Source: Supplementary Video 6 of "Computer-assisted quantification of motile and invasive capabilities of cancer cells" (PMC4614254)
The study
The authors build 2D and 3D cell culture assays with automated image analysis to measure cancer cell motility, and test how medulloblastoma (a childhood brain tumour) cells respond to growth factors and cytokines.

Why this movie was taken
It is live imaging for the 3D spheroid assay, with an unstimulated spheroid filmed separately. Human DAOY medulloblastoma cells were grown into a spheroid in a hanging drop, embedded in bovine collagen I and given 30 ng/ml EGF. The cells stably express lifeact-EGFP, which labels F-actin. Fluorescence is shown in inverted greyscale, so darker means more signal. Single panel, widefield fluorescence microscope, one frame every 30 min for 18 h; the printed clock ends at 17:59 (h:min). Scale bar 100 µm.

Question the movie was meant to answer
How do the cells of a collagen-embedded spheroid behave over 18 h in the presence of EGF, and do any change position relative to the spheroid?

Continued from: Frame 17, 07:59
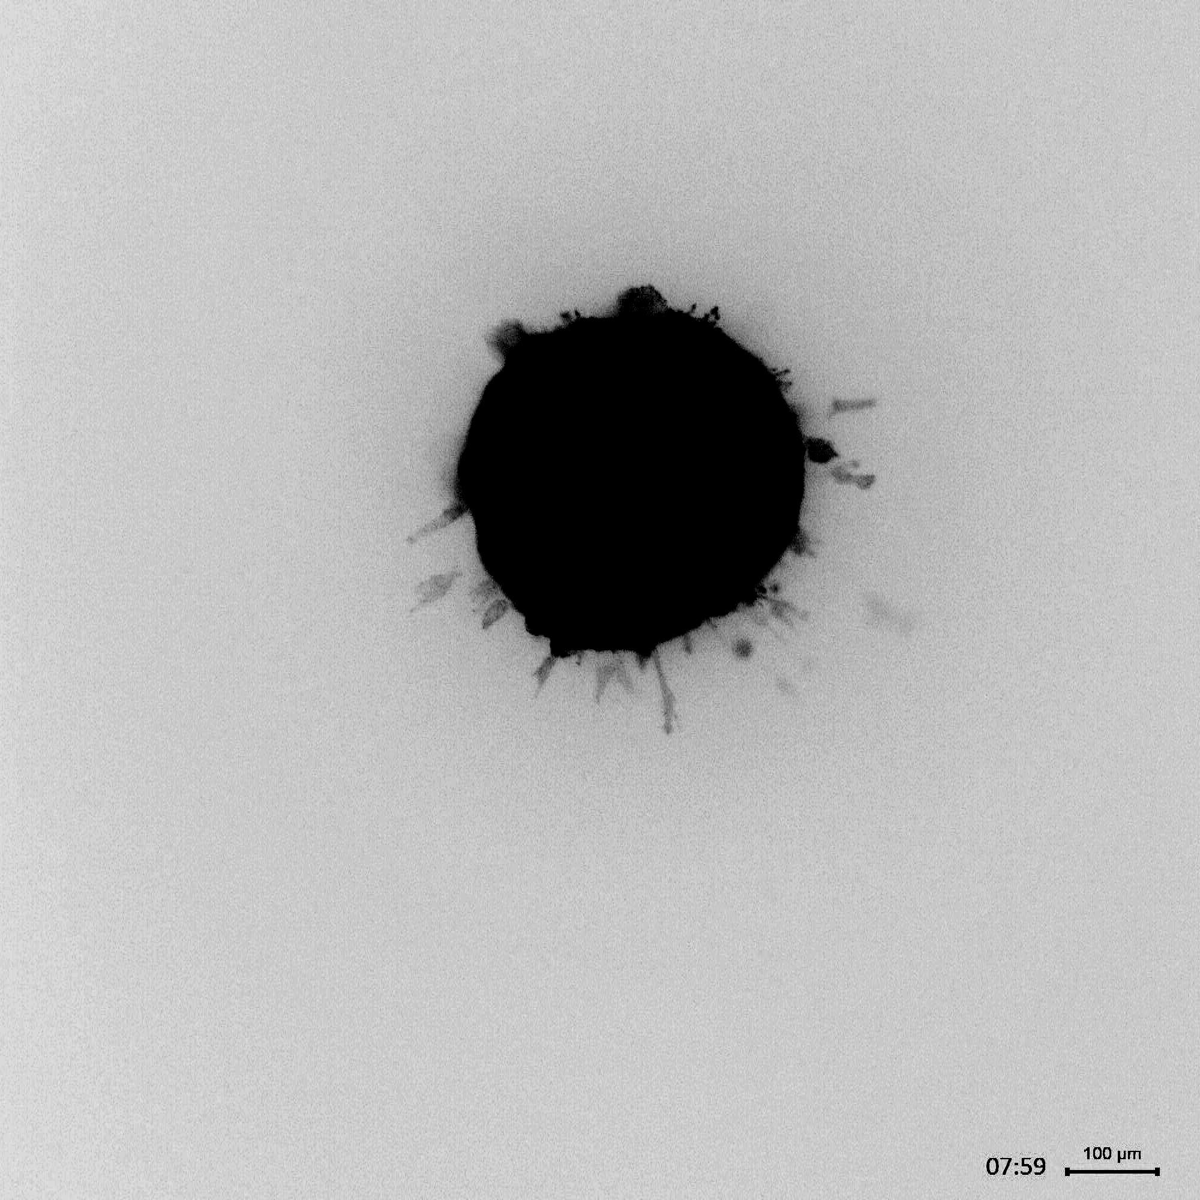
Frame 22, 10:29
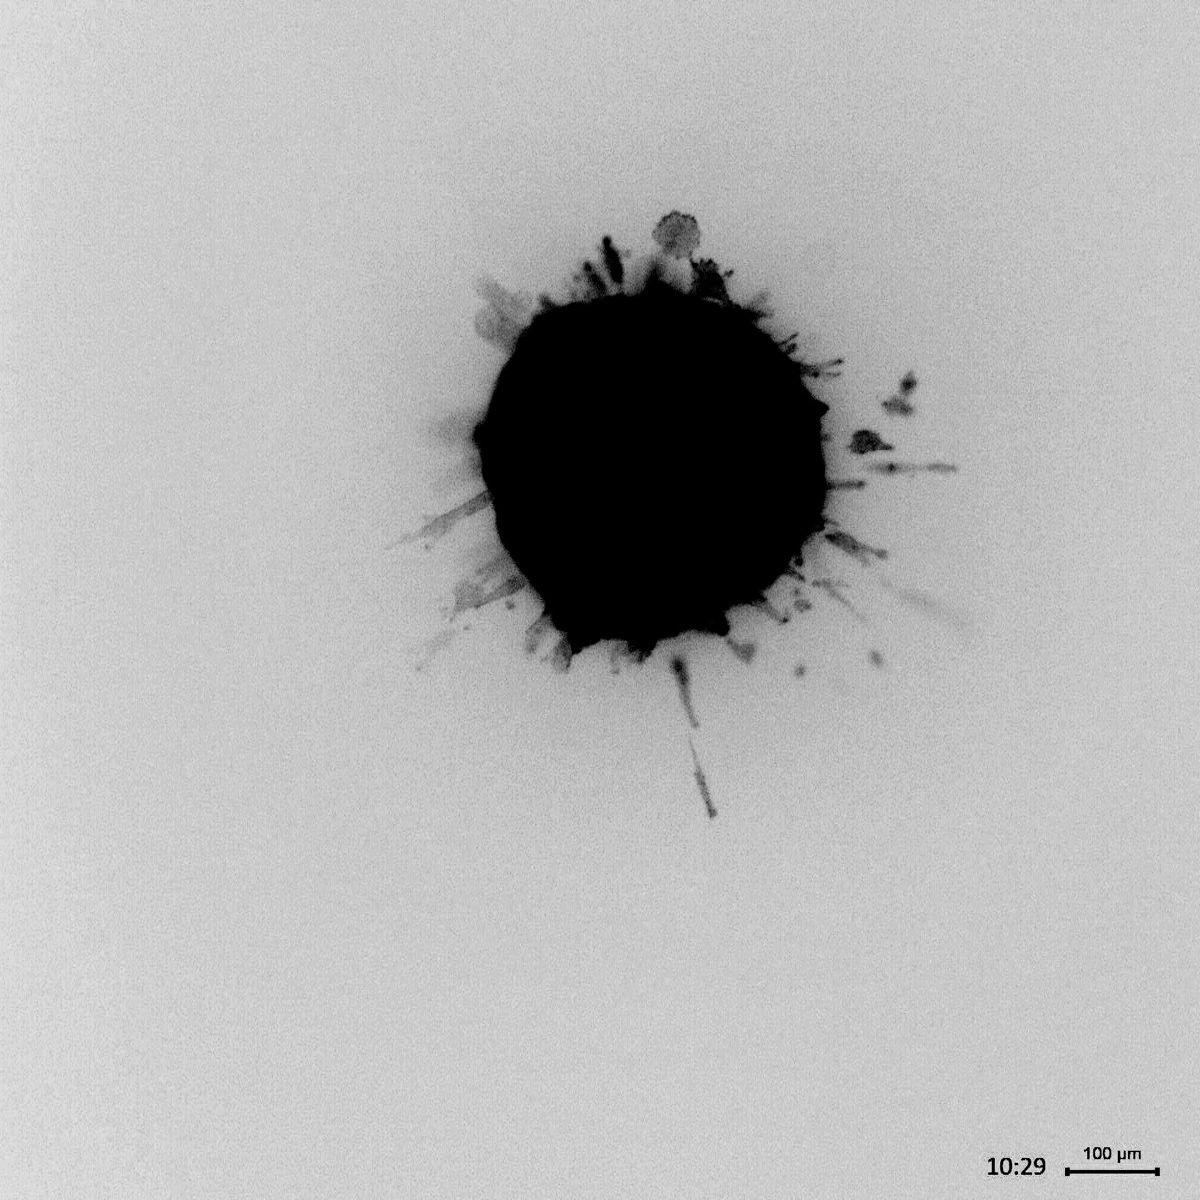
Invasion now includes DAOY cells leaving along a shared line. The long lower process has become a free spindle cell: its tip advances about 40 µm/h relative to the spheroid, reaching roughly 190 µm from the rim. From about 09:29 a second cell emerges behind it and now stretches nearly to its tail. The follower may be using collagen the leader has aligned, pulled open or digested, though the matrix is not labelled; a shared thin tether is also possible.

Other cells move differently. On the right, one cell elongates to about 100 µm while a compact neighbour detaches but gains only about 10–15 µm/h, and another alternates between stretched and rounded, consistent with extension followed by rear contraction. The upper knob climbs outward on a narrowing neck as a broad, scalloped body, possibly a blebbing cell or small cluster, now barely connected. The first forked process has shrunk back to stubs, so it was abortive. The core keeps widening slowly, to about 370 µm.

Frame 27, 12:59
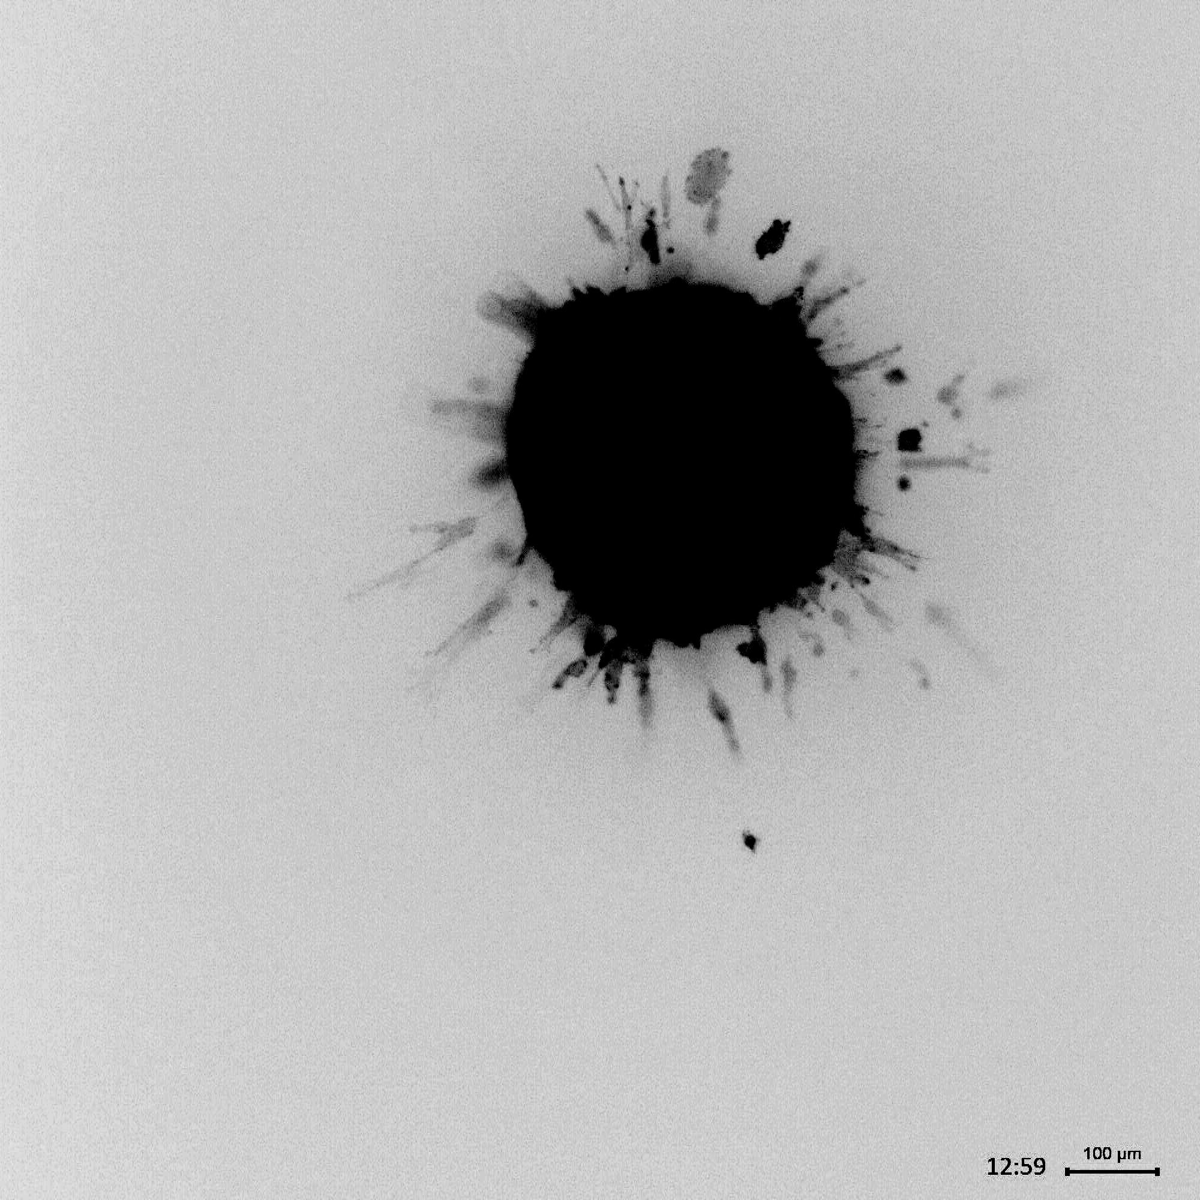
Invasion is now broad, with more DAOY cells leaving around the margin while individual cells alternate between advance and pause. The leader below draws its tail in first: its roughly 85 µm spindle shortens to about 50 µm by 10:59 while the tip still advances. The tip then slows and stops by about 11:59, and the cell condenses into a dense body under 20 µm across that stalls some 220 µm from the rim. Actomyosin contraction of the rear followed by loss of front traction is probable; mitotic rounding or damage is possible, but no division or fragmentation shows. The follower is now free but advances only about 15 µm/h, leaving a gap of about 85 µm, so the shared tether I suggested is unlikely and track-following remains unproven.

The upper scalloped body has detached and moves out at 20–25 µm/h, its dense neighbour at about 15–20 µm/h. A lower-left spindle extends faster, near 35–40 µm/h, with its rear leaving the rim. A compact right-hand cell elongates, then rounds with little gain, supporting a stretch-and-contract cycle. New processes crowd the lower rim, and the core has widened further, to about 380 µm.

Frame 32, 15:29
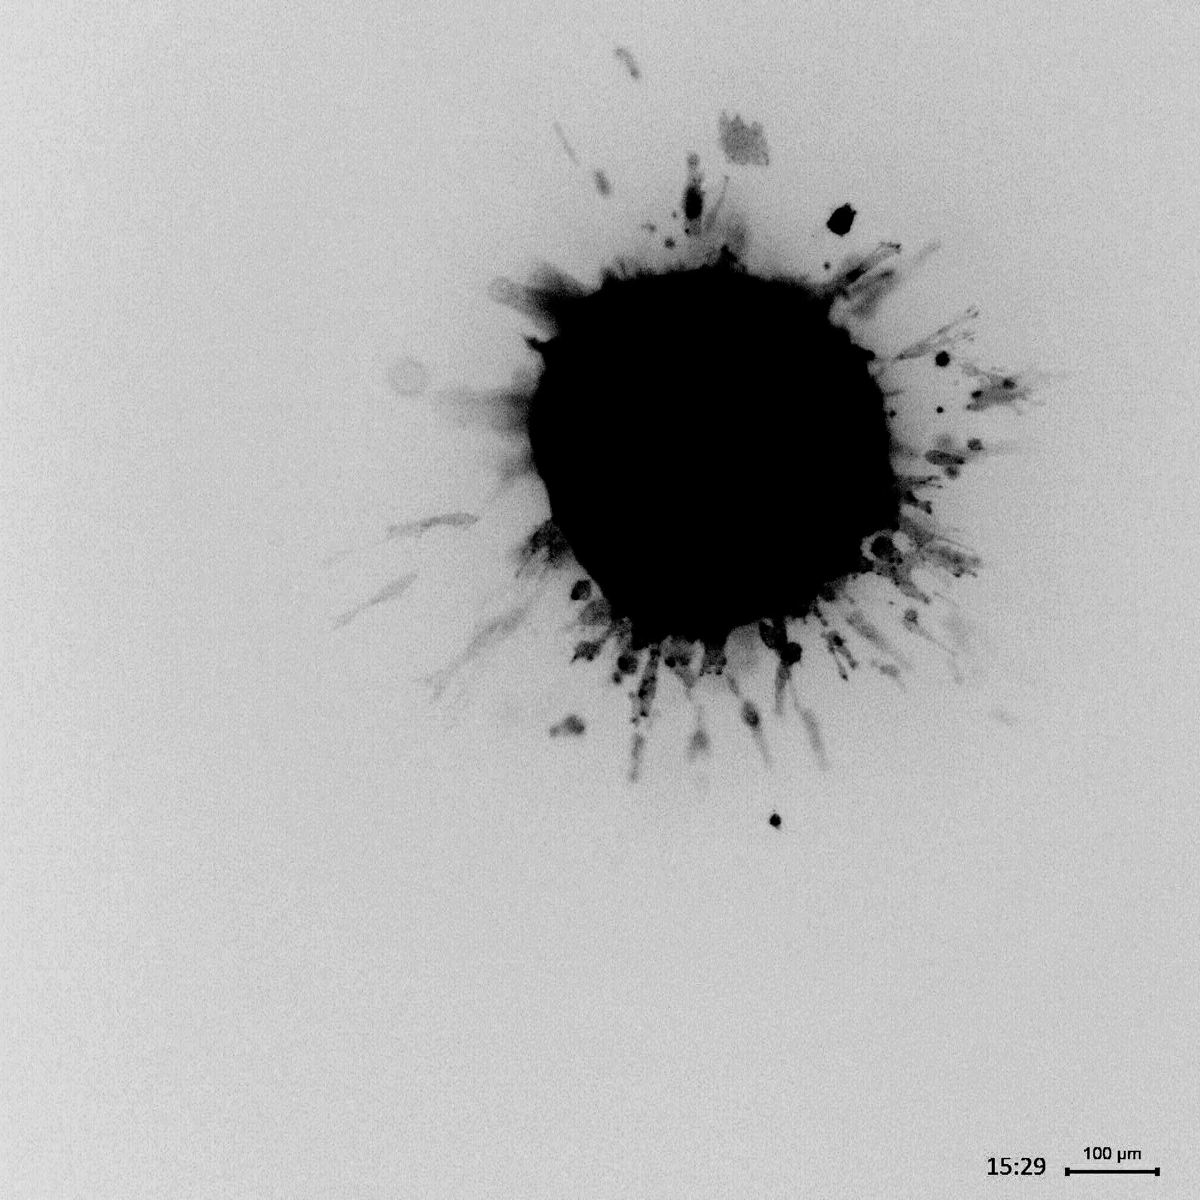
Invasion continues with more DAOY cells free in the collagen, and individual cells now differ sharply in speed. A thin upper spindle breaks away and travels at roughly 50 µm/h relative to the spheroid, ending some 230 µm from the rim. The upper scalloped body and its dense neighbour slow to about 10–15 µm/h.

Shape alone does not predict progress. The compact right-hand cell spreads again, evidence for a reversible stretch-and-contract cycle, but by 15:29 it overlaps a neighbour ahead, so the branched processes and any apparent burst of speed cannot be assigned to it. A lower-left cell leaves the rim elongated, rounds up by 14:29 while still advancing about 25–30 µm/h, then puts out processes again; a contractile, amoeboid-like phase is possible. The former leader below stays condensed, shrinks slightly to about 14 µm and slips a little back toward the spheroid; over 2.5 h without dividing makes mitosis unlikely, leaving quiescence or damage. Its follower gains only about 5–10 µm/h.

Processes crowd the lower and right rim. The core is now about 390 µm in mean diameter, versus about 320 at the start, through loosening, growth or merging rim cells, although saturated glow may inflate it.

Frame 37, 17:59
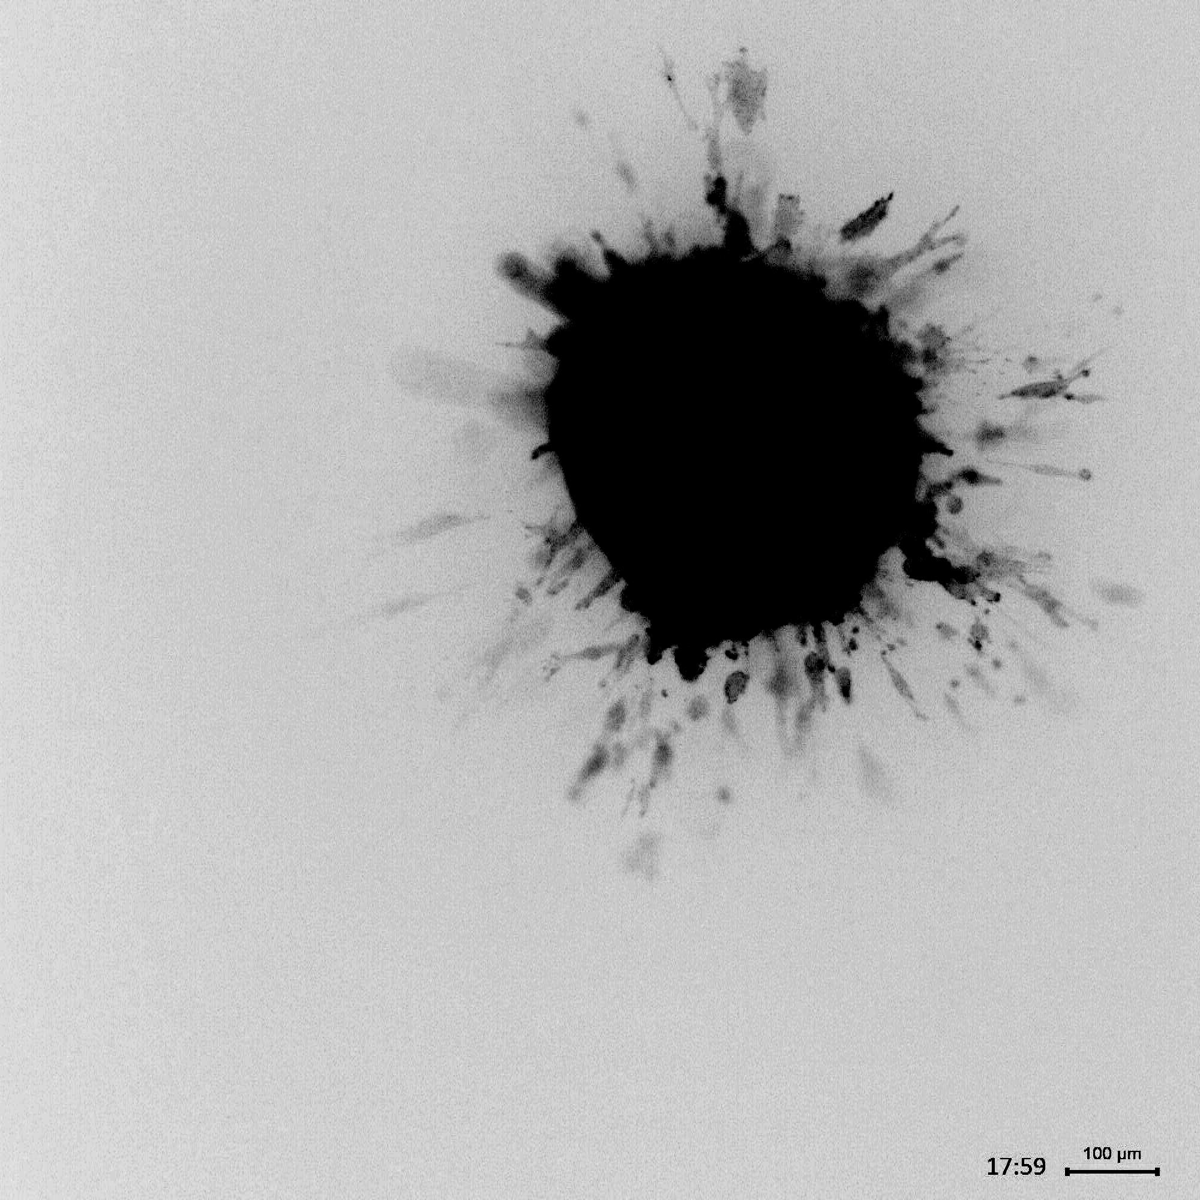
The EGF-treated DAOY spheroid ends the movie invading around most of its margin, as single cells and possibly as small groups. Below it, one cell advances steadily at about 40 µm/h relative to the spheroid to roughly 200 µm from the rim. Early leaders do not hold their lead: the fast upper spindle moves out briefly, forks, then slides back about 35 µm after 16:29, probably having lost front grip. Its dense neighbour stretches to about 75 µm with little net advance, so elongation alone is not locomotion, while the scalloped body resumes at about 20 µm/h.

From about 16:29, a thick, lumpy arm grows from the lower-right rim and stays attached, and after 16:59 a new body emerges on top and reaches the cell ahead. These could be connected strands or followers on remodelled collagen, though overlapping saturated cells look the same. The lower-left cell that had rounded is now elongated, weakening my amoeboid suggestion. The condensed former leader, a sharp sphere at 16:29, has lost over 90% of its signal by 16:59 and leaves no blurred disc, which favours lysis over loss of focus.

Cells clearly changed position relative to the spheroid. The unstimulated spheroid also lost cells but far fewer, which fits an EGF effect, though one spheroid per condition cannot establish it.

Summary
DAOY cells leave a cohesive spheroid by extending F-actin-rich processes into collagen. Integrin grip and actomyosin contraction probably then pull the cell body free. At the start the rim was smooth and no labelled cells lay in the gel. By 01:29 a few surface bumps appeared. One soon flattened, though its site bulged again from 04:29, while another had become a roughly 30 µm process by 02:59. Sites stayed sparse until about 04:00, then multiplied. By 07:59 outward-aligned cells were clearly separated from the rim, and by 12:59 cells were leaving around most of the margin. Individuals differed: some reached 40–50 µm/h relative to the spheroid, while others stalled, rounded, forked or re-extended. At 17:59 detached cells lay up to about 200 µm or more from the rim, alongside attached multicellular-looking arms. The core widened steadily, from about 320 to 410 µm in mean diameter, though saturation may exaggerate this. The whole spheroid's shifts are not migration.

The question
Yes: after a lag of a few hours, cells in this EGF-treated spheroid extended processes, detached and moved outward relative to the spheroid. The empty collagen at -00 is the baseline, 01:29 shows only rim bumps, 07:59 shows gaps behind separated cells, and 12:59 and 17:59 show wide dispersal. Movement is intermittent and varies between cells, and most of the spheroid remains a cohesive mass. Internal behaviour and total numbers leaving are only partly covered, because the core is saturated and cells go out of focus. The separately filmed unstimulated spheroid also invades: it has rim processes from its first frame and a free cell by 02:59, so EGF is not needed to start, and the lag here need not be EGF's timing. By 17:59, however, the EGF spheroid has about three times as many separate labelled bodies and roughly four to six times the labelled area in the gel, and its core widened about 27% against 11%. This fits published work in which EGF promoted DAOY dispersal in collagen (PMC4302160) and EGF-induced collagen invasion depended on the kinase MAP4K4 (PMC5955425). With one spheroid per condition, the two movies suggest but cannot prove that EGF increased the extent of invasion.

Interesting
Possible shift to group invasion: late thick arms at the lower right and top remain joined to the spheroid at 17:59, after mostly single-cell departures. They may be connected strands or followers using remodelled collagen. Confidence is low to moderate, since cells overlap. Test with confocal imaging of nuclei, junctions and collagen, with and without protease inhibition.

Leader collapse: the early lower leader pulled in its tail from 10:29, condensed by about 11:59, stalled for over four hours while shrinking to a 14 µm sphere, and vanished between 16:29 and 16:59. Isolation or confinement might injure leaders. The collapse is well supported; death is the likelier reading, because a sharp body lost over 90% of its signal without blurring, but a jump out of the focal plane is not excluded. Test with a caspase or membrane-integrity reporter, a nuclear marker and z-stacks.

Small round bodies: several labelled bodies that look smaller than whole cells lie near the lower and right rim at 12:59 and 17:59. They could be fragments shed during rear detachment, apoptotic bodies, or cells seen end-on. Confidence is low. Test with nuclear and membrane labels, annexin V and faster volumetric imaging, with and without myosin inhibition.

